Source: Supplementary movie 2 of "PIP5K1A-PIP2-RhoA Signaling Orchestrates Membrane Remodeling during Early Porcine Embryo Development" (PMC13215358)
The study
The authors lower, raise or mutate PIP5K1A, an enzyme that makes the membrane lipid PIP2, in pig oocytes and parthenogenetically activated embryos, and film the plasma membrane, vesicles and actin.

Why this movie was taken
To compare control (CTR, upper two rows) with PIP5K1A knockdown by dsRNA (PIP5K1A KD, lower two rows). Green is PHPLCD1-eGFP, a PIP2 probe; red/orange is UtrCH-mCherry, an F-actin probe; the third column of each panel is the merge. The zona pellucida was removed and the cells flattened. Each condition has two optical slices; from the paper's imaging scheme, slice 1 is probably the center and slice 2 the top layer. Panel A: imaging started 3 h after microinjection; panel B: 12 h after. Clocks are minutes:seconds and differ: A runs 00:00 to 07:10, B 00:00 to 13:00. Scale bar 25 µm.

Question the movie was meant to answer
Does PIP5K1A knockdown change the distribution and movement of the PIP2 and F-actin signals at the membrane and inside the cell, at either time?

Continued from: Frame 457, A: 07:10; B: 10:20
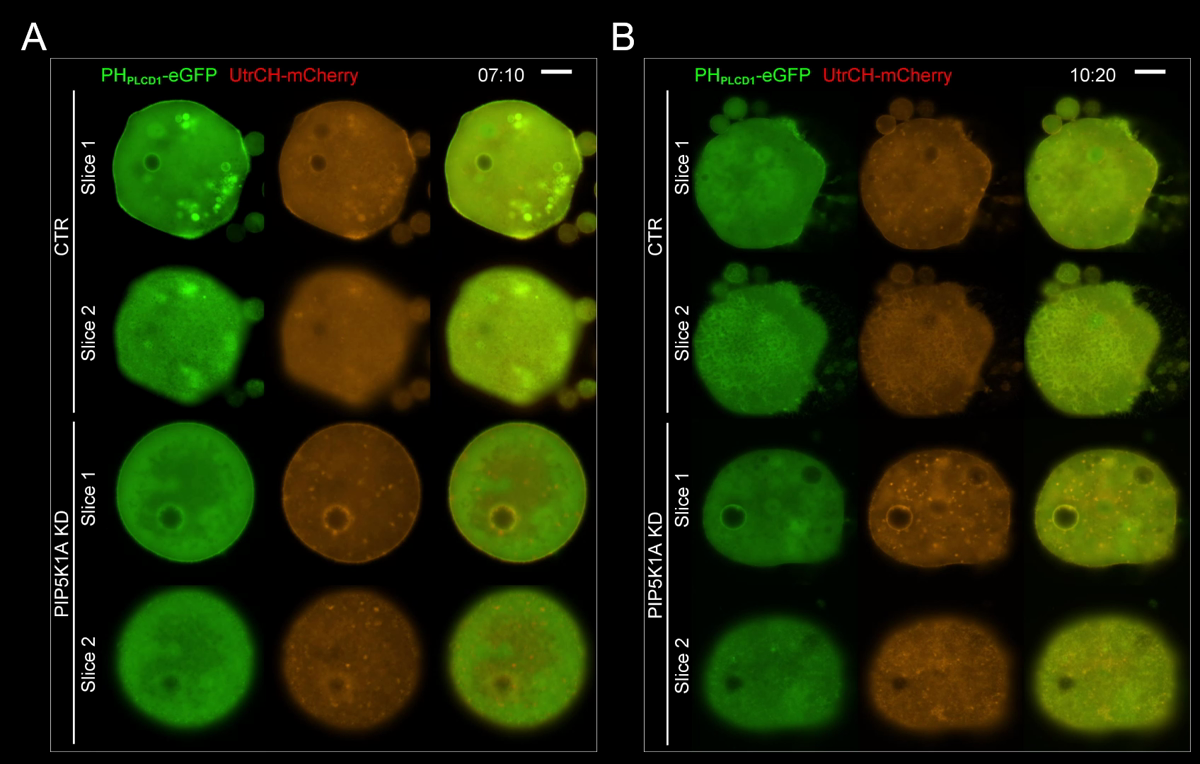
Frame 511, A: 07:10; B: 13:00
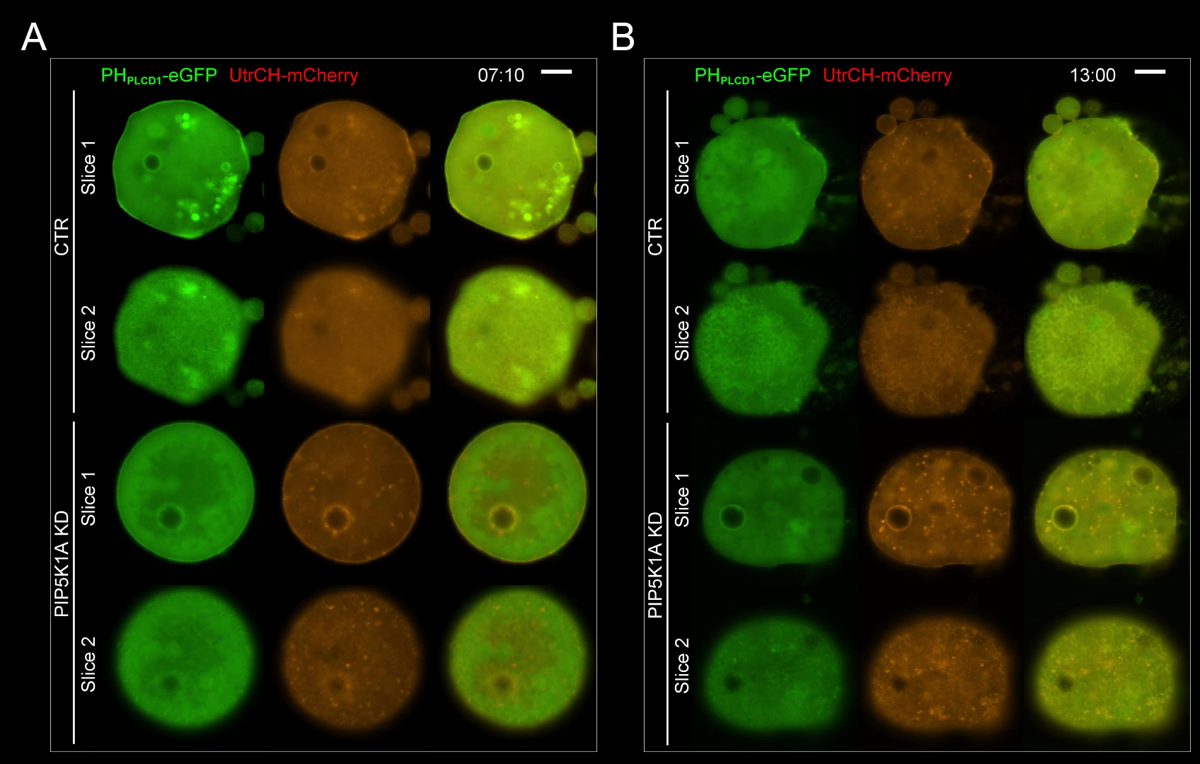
At 12 h, the control holds its shape and cortex to the end. Both probes along the angular edge stay about as strong relative to the cytoplasm as at 10:20, uneven rather than uniform, brightest at the corner near the attached blebs and studded with small UtrCH puncta. The probable pronucleus stays visible at about the same size, and the upper-slice mesh of probable microvilli persists. The angular form is therefore a stable state over these minutes, with cortical actin and PIP2-rich membrane still in place. Its cytoplasmic actin foci remain as well.

The knockdown cell keeps its actin foci to the end, and they become more conspicuous in its upper slice, with no clearance. Near that surface most foci overlap PIP2-probe texture, unlike those in the central slice, so actin may be linked to PIP2-rich membrane close to the cortex and not deeper in. Its large vacuole holds its size and both probes. Knockdown thus leaves PIP2-probe membrane and actin assembly in place. These cells suggest a smoother surface and more cytoplasmic foci after knockdown, without clear directed vesicle traffic in either condition, but one cell per condition cannot establish the effect.

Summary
In these pig oocytes or one-cell parthenotes, PIP2-rich membrane and F-actin meet at the cortex, on vacuoles and on some vesicles, but the two can vary separately. At 3 h, the control cell holds clusters of PIP2-probe vesicles beneath its cortex throughout. Between about 01:50 and 02:50 it loses its fine surface actin and its vacuole's UtrCH ring while the PIP2 probe stays. It then becomes angular, with both probes building up at one corner by 07:00. The knockdown cell stays round, with a largely diffuse PIP2 probe, a sharp cortex and a vacuole coated by both probes. Its cytoplasmic actin foci are numerous near 00:00, 03:00 to 03:40, and 06:40 to 07:00 and sparse between. The vacuole stays the same size in the central slice throughout, so repeated assembly and disassembly is more likely than focus drift.

At 12 h, the control loses its cytoplasmic actin haze over the first 3 min, most of it by 01:40. It then gains small actin foci and a mesh of PIP2-probe ridges, probably microvilli or folds. The knockdown cell keeps a smoother edge, a double-labelled vacuole and actin foci through 13:00, changing from coarse to finer foci by 10:20. Each cell contains a UtrCH-poor body of about 10 to 11 µm holding PIP2 probe, probably a pronucleus.

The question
The movie answers partly. Distribution differs: at 3 h (A 00:00, 03:40, 07:00) the control has PIP2-probe vesicle clusters that the knockdown lacks, and at 12 h (B 06:40, 13:00) the control has a textured surface where the knockdown has a smoother edge and roughly two to three times as many distinct actin foci in the central slice. PIP2-probe membrane and cortical actin persist after knockdown, so neither is abolished. For movement, the knockdown foci appear and disappear at 3 h but persist at 12 h, without net inward or outward drift at 12 h, and neither condition shows clear directed vesicle traffic. F-actin is also cleared in the controls, from the surface and vacuole at 3 h and from the cytoplasm at 12 h, so fast actin turnover is not a feature of knockdown alone. One cell per condition, possible differences in probe level, and no rescue or measure of knockdown prevent attributing these differences to PIP5K1A.

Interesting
1. The 3 h knockdown foci recur about every 3.5 min while the cortex and vacuole persist. This is probably a cytoplasmic actin cycle, but not one caused by knockdown: in the paper's Movie 1, an embryo described without knockdown also shows foci that come and go, about every 2 min. Confidence is moderate for a cycle and low for any effect of knockdown on its period, with only three high states in one cell. Longer full-volume imaging of many control and knockdown embryos at matched UtrCH levels, with and without Arp2/3 or formin inhibitors, would test it.

2. Vacuole actin and PIP2 uncouple. The control rim loses UtrCH but its PIP2-probe signal strengthens (A 03:40), then dims late (A 07:00), whereas the knockdown coat becomes beaded with UtrCH by 07:00 with much weaker PIP2-probe beading. Actin there may be controlled by something besides PIP2 level. Confidence is moderate. Acute PIP2 depletion at the vacuole, with a second PIP2 probe and an independent actin marker, would test it.

3. Both control cells become angular, while the 3 h knockdown cell stays round and the 12 h one stays smooth with a single flattened side. The 3 h control's outline also shrinks by about 10% in area by 04:40, against about 2% by 04:00 in the knockdown. PIP5K1A might support membrane–cortex attachment or tension, but attached fragments could pull on the controls and flattening could differ. Confidence is low. Measuring tension by micropipette aspiration in many cells freed of fragments, with rescue by wild-type or catalytically dead enzyme, would test it.

